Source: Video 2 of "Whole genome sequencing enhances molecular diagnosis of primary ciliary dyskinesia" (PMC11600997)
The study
The authors sequence the whole genomes of eight children and young adults with PCD, an inherited disorder of motile cilia, and of parents where available. They compare the variants found with clinical features, electron microscopy of cilia and high-speed video microscopy (HSVM) of nasal brush samples.

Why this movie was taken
HSVM is used in PCD diagnosis to assess ciliary beat pattern and frequency. The movie covers cases 7 and 8, who carry variants in DNAH11, an outer dynein arm heavy chain gene: case 7 a homozygous missense variant, case 8 a 2-bp deletion plus a missense variant. The images are greyscale, with no fluorescent marker. The first frame is labelled "HG-007 DNAH11" (case 7); the last frame shows a different field with no label, presumably case 8, but this is not confirmed. Frame rate, playback speed and scale are not given, so beat frequency cannot be read from the file.

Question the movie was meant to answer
Do the cilia of these two patients move, and if so, how?

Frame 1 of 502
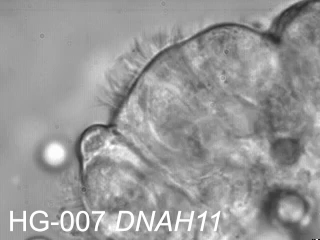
This is a strip of nasal epithelium brushed from case 7, seen edge-on without a stain. Multiciliated cells carry a dense brush of cilia on their apical face; here one stretch of the rounded edge bears such a brush, so these cells have built and extended cilia despite the *DNAH11* variant. The adjoining apical surface looks bare, and a small bulging cell beside the tuft also shows no clear cilia; these may be secretory or other non-ciliated cells, or ciliated cells damaged by brushing.

In a healthy cilium, dynein arms on the nine outer doublets use ATP to slide neighbouring doublets, and the axoneme turns that sliding into a fast effective stroke and a curled recovery stroke that move mucus. DNAH11 is a motor heavy chain of the outer arms in the proximal part of the cilium, near the cell. In other patients its loss often leaves the arms looking normal by electron microscopy while the beat ranges from almost static or stiff to fast and ineffective, even among siblings with one genotype (PMC7690114), which is why live imaging matters.

Many shafts in the middle of the brush are bowed, with tips curved toward the bare dome, while those next to the small cell stand out straighter. A shared bow hints at a beat caught midway, but one frame cannot exclude fixed, bent cilia; the following frames must show whether they bend.

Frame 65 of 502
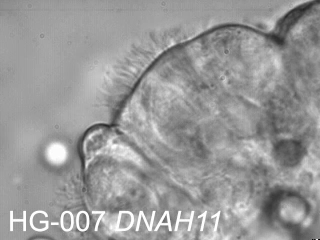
The cilia of case 7 are bending actively, so they are not paralysed. The brush sweeps low toward the bare dome, rises in arcs whose tips still hook toward the dome, stands outward, and then does it all again: it was lowest near frames 22 and 49, so one beat lasts about 28 frames, and now it is fairly straight and outward. Neighbours share each lean, suggesting local coordination. Curvature as well as tilt changes, and it changes relative to the apical edge, so the axonemes are bending themselves and are not simply carried by the slight rocking of the whole strip.

Some dynein must therefore be sliding doublets. Candidates are the inner arms, outer arms further along the shaft (which use DNAH9 with DNAH5), and perhaps a partly working missense DNAH11. The playback rate is unknown, so the frame count gives no frequency in hertz.

I should add that the cell below the bulge also carries cilia, and these shift too.

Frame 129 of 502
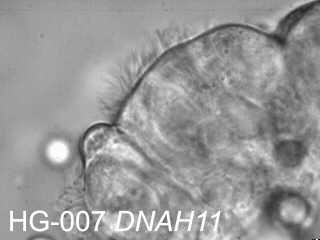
The cilia of case 7 keep cycling through the same postures, so their motors are driving a repeated beat rather than occasional twitches. Twice in this interval, near frames 77 and 105, the brush folds low toward the bare dome, then rises into outward arcs with tips curved toward the dome and straightens outward before the next fold. The gap is again 28 frames, so no extra beats hide between these folds.

The beat is not simultaneous along the brush. Now the cilia nearest the small cell splay outward while those further up already lean toward the dome. The middle of the brush folds first, and cilia nearer the small cell follow by up to about 5 frames, roughly a fifth of a beat; those at the dome end also lag slightly. Such a graded delay fits short-range metachronal coordination, which in other epithelia arises partly through fluid coupling, although lag in both directions is not a simple one-way wave.

The folding tilts shafts close to their bases, so the proximal region, where DNAH11 normally works, is not rigidly fixed. Reduced bending there remains possible, and nothing here shows whether the stroke moves mucus effectively.

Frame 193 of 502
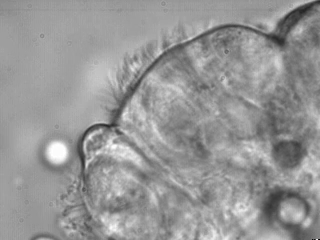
Case 7's cilia are still beating, with no sign of fatigue or arrest. The main brush folds low toward the bare dome three times, near frames 133, 161 and 188, rising each time through hooked arcs to an outward posture, and it is now just leaving the last fold with curved shafts close to the surface. The unchanged 28-frame spacing fits sustained, ATP-driven dynein sliding despite the homozygous missense variant.

With the caption gone from this same field, more of the lower cell's brush is visible. Its cilia appear sometimes as long side-on shafts and sometimes, as now in part, as clustered dots and short segments. They are probably being seen partly end-on, so their beat may carry them through the focal plane. This could reflect the cell's different orientation rather than an abnormal circular stroke.

The round body beside the epithelium rocks to and fro along with the strip but is not carried away. It may be attached or simply carried by fluid that moves back and forth, so it neither proves nor excludes useful flow.

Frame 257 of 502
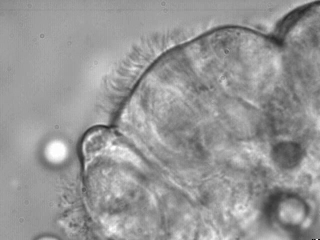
Case 7's cilia keep a steady rhythm. Twice over, the main brush goes through the same order of postures: shafts fairly straight and outward, then folded low toward the bare dome (near frames 216 and 245), then raised in arcs whose tips hook toward the dome, as now. Consecutive frames show the same order, so it is real and not a product of spaced sampling, and each round again takes about 28 frames.

The tips also sweep toward the dome roughly one and a half times as fast as they come back. The effective stroke therefore probably runs toward the dome, and the arcs are the recovery, with dynein-driven bending drawing the shafts back while the tips trail. These axonemes still make an asymmetric stroke, the kind that propels fluid. The middle of the shafts swings from slightly past upright on the small-cell side to about 60 degrees toward the dome; whether that is reduced cannot be judged without a healthy control.

The lower cell's cilia also keep changing posture, but on a slower cycle of about 33 frames, so neighbouring cells in this strip are not locked to one rhythm. The nearby round body still stays put overall.

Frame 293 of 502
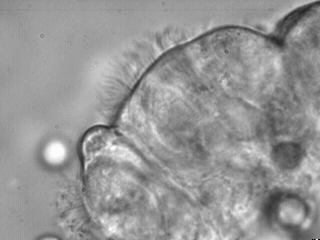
Case 7's cilia complete the same sequence once more, so the stable beat holds up. From hooked arcs the main brush straightens outward, folds low toward the bare dome near frame 273, rises through a mixed lean back into arcs, and is now fairly straight and outward again. This is one further 28-frame beat and supports the asymmetric stroke described earlier.

The brush is now parted: cilia near the small cell stand outward, while a group nearer the dome is more bunched and tilted, as expected if the two groups are at different phases of the beat.

The lower cell's cilia go from long shafts to a compact cluster near the surface, then to dots and short segments. The epithelium also shifts as a unit and returns, without obvious deformation of its cells. This rocking repeats about every 34 frames, out of step with the main brush but close to the lower cell's own 33-frame cycle, so it is probably driven by the lower cell's cilia or by others out of view rather than by the main brush. If so, those cilia exert force on the fluid or surface, but this does not show that they clear mucus.

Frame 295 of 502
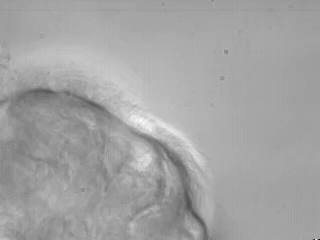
The movie has cut to another strip of epithelium, presumably from case 8, so the new shape is not a change in case 7's cells. These cells have also built cilia: a longer, more continuous fringe follows the rounded apical edge. Down the far shoulder its shafts lie low and nearly parallel to the surface, all leaning the same way, while over the crest they form a fainter haze.

A shared lean could mean common polarity and phase, cilia caught near the end of a stroke, or stiff cilia resting that way. The haze could be fast beating or simply cilia out of focus. The fringe hardly differs between the first two frames after the cut, too brief a sample to call it immotile.

If this is case 8, the 2-bp deletion probably shifts the reading frame, leaving the missense allele as the main source of full-length DNAH11, assuming the variants lie on opposite alleles. Whether these cilia bend is now the question.

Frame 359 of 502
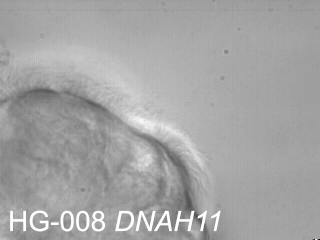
The caption now confirms these cells as case 8, and their cilia are moving, so the shared lean was not a fixed, stiff rest position everywhere. The clearest beat is at the shallow dip between the crest and the shoulder: there the shafts lie flat toward the shoulder, rise to nearly upright (near frames 307, 333 and now), and lie flat again between. One beat takes about 26 frames. The apical edge beneath hardly moves, so the cilia are bending rather than being carried by the tissue. Fine shafts over the crest also shift, so the haze there is at least partly motion.

Enough dynein must therefore be sliding doublets, as in case 7; probably the missense DNAH11 retains some function, or other dyneins sustain the beat without it. Neighbouring shafts at the dip rise and fall together, suggesting local coordination.

Further down the shoulder the shafts keep their lean and move only slightly and irregularly, without the 26-frame rhythm. The defect may therefore be patchy between neighbouring cells, although overlapping rows or a different viewing angle on the shoulder could hide part of a stroke.

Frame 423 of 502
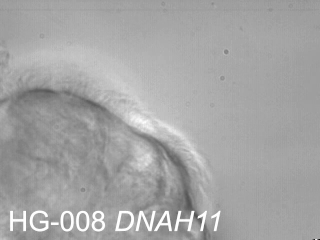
Case 8's cilia at the dip keep beating without visible arrest, so this is sustained dynein-driven motion like case 7's. They go from nearly upright to flat and back, lying flat near frames 373, 400 and now, with the same 26-frame rhythm, while the apical edge stays nearly still. Motion reaches down to the lower part of these shafts, and the swing is about as wide as case 7's, so the beat here is not simply shallow.

The shoulder differs. Its shafts keep the down-shoulder lean throughout, change angle by only some 20 degrees, and show no matching rhythm; some of the tips seen above it belong to dip cilia sweeping over it as they flatten. Weak motor drive or stiffness in those cells could explain this, as reported in other DNAH11 patients (PMC7690114), but so could overlapping rows or strokes directed along the line of sight.

A small particle just beyond the dip's tips moves toward the shoulder as the cilia flatten, then back toward the crest as they rise. It probably rides on the fluid, which would mean that the beat moves liquid, but over this one cycle it gains little ground, so useful transport is not shown.

The broad outer haze hardly changes, so it is probably mostly out-of-focus light.

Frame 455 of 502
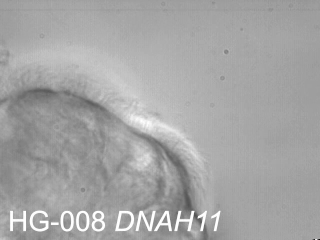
Case 8's dip cilia repeat their cycle, so their dynein-driven motion is rhythmic as well as sustained. They lie flat at the start, rise into a nearly upright, tip-bent fringe near frame 437, lie flat again near frame 451, and have now begun to lift outward once more: one 26-frame beat and the start of the next. The tips move faster toward the shoulder than back toward the crest, so the effective stroke may run down the shoulder, but the two halves take similar numbers of frames and the direction is a guess.

The shoulder shafts keep their lean and show only small, irregular changes. The tips that separate over the upper shoulder while the dip lies low are at least partly the dip's own cilia reaching across, so the apparent alternation of the two stretches does not show a phase lag between two beating groups. On the crest, fine shafts swing more gently and more slowly, roughly every 29 frames. Neighbouring stretches thus differ in both amplitude and pace, which argues against one metachronal wave across the whole fringe.

The fixed specks beyond the cilia do not drift; they may be stuck or on the optics, so they say nothing about flow.

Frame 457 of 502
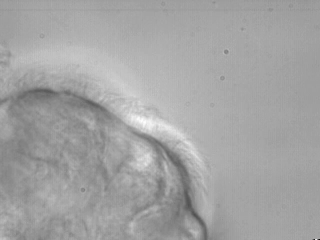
Case 8's dip cilia are lifting out of their flattened posture in these two frame steps. Their tips move outward and back toward the crest together, which is the opening of the rise already seen in earlier beats, while the apical edge stays in place, so the axonemes are bending or tilting under their own drive. On the shoulder the shafts keep their down-shoulder lean and change very little.

Two steps are under a tenth of the 26-frame beat, so the cilia pass through intermediate postures smoothly and neighbouring frames are enough to follow the stroke.

With the caption gone, the apical edge can be followed below the shoulder into a notch and then a smooth bulging cell. I see no distinct cilia on that bulge; it may be non-ciliated or damaged, or its cilia may be out of focus.

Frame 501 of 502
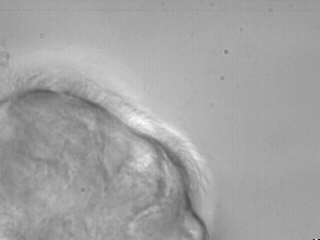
Case 8's dip cilia go on beating to the end of the recording. They stand nearly upright near frame 462, flatten near 477, stand up again near 488 and now lie low once more, still on a 26-frame rhythm with no sign of arrest. On the crest, distinct curved shafts now stand out near the surface, so cilia there are active too, though with a smaller and slower swing.

The shoulder shafts never swing upright. A few long tips project there and shift slowly, but the layer beneath hardly changes over a beat, so these cilia are either weakly driven, stiff, or beating in a plane we cannot see. One brushed strip thus contains strongly and weakly moving stretches side by side.

Both patients' cilia therefore move rhythmically, with local coordination inside a patch but different rhythms between patches. Residual DNAH11 function or other dyneins could sustain this; in other families with DNAH11 variants the beat ranges from almost static to hyperkinetic (PMC7690114). Visible motility does not exclude PCD: the beat may be too uneven, stiff or ill-directed to clear mucus, which this movie does not test.

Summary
Airway multiciliated cells move mucus when dynein arms use ATP to slide neighbouring microtubule doublets, bending each cilium through an effective and a recovery stroke. DNAH11 is an outer-arm motor of the proximal shaft. Times are frame numbers because real speed is unknown.

Case 7's cells (frames 1-293) carry a dense ciliary brush beside a bare-looking dome. It beat without arrest, about every 28 frames: shafts stood outward, folded low toward the dome and rose in hooked arcs. Cilia near the small cell lagged the middle of the brush by up to a fifth of a beat. The lower cell's cilia cycled more slowly, about every 33 frames, and the strip rocked at nearly that slower pace, out of step with the main brush.

Case 8's cells (frames 294-502; captioned HG-008, as at frame 423) bear a longer fringe over an almost still apical edge. Cilia at the dip between crest and shoulder swung from nearly upright to flat about every 26 frames until the end. Crest cilia moved more gently, and shoulder cilia kept a down-shoulder lean with only small, irregular changes.

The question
Yes: cilia move in both patients. Compare case 7's outward shafts at frame 206 with its folded shafts at frame 216, and case 8's nearly upright dip shafts at frame 437 with the same stretch lying flat at frame 451. By contrast, case 2's fringe in the study's DNAH5 movie keeps the same pattern from frame to frame.

How they move differs from patch to patch. Case 7's main brush makes a wide, asymmetric stroke, faster toward the dome than back, with mid-shafts swinging to about 60 degrees. Case 8's dip cilia also swing widely, but their neighbours on the shoulder barely beat in this view. The authors call these cilia dysmotile, and uneven rhythm and amplitude between neighbouring stretches is the clearest irregularity here. Frequency in hertz and mucus clearance cannot be judged, and no healthy control is shown. Motility here does not exclude PCD.

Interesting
First, case 8's dip and shoulder cilia sit side by side yet differ greatly in swing. Cells with the same genotype might keep different amounts of motor drive, or brushing may have damaged some, or the shoulder may beat out of the viewing plane. Confidence is high for the difference in visible motion and low for its cause. Imaging several strips from several angles, with DNAH11 and DNAH9 immunostaining of individual cells, would test it.

Second, case 7's main brush and lower cell keep different rhythms (28 and 33 frames), and the strip rocks near the slower one (about 34). Coordination thus seems to hold within a patch but not across it. Confidence is high for the two rhythms and moderate that the lower cell, or unseen cilia like it, drives the rocking. It could be normal for a loose strip; healthy strips imaged the same way would test whether DNAH11 defects worsen it.

Third, a small particle beyond case 8's dip moved toward the shoulder as the cilia flattened and back as they rose (about frames 365-388), with little net gain. The beat may stir fluid more than it transports it. Confidence is low, from one particle over one cycle. Many tracer beads over many beats would test it.

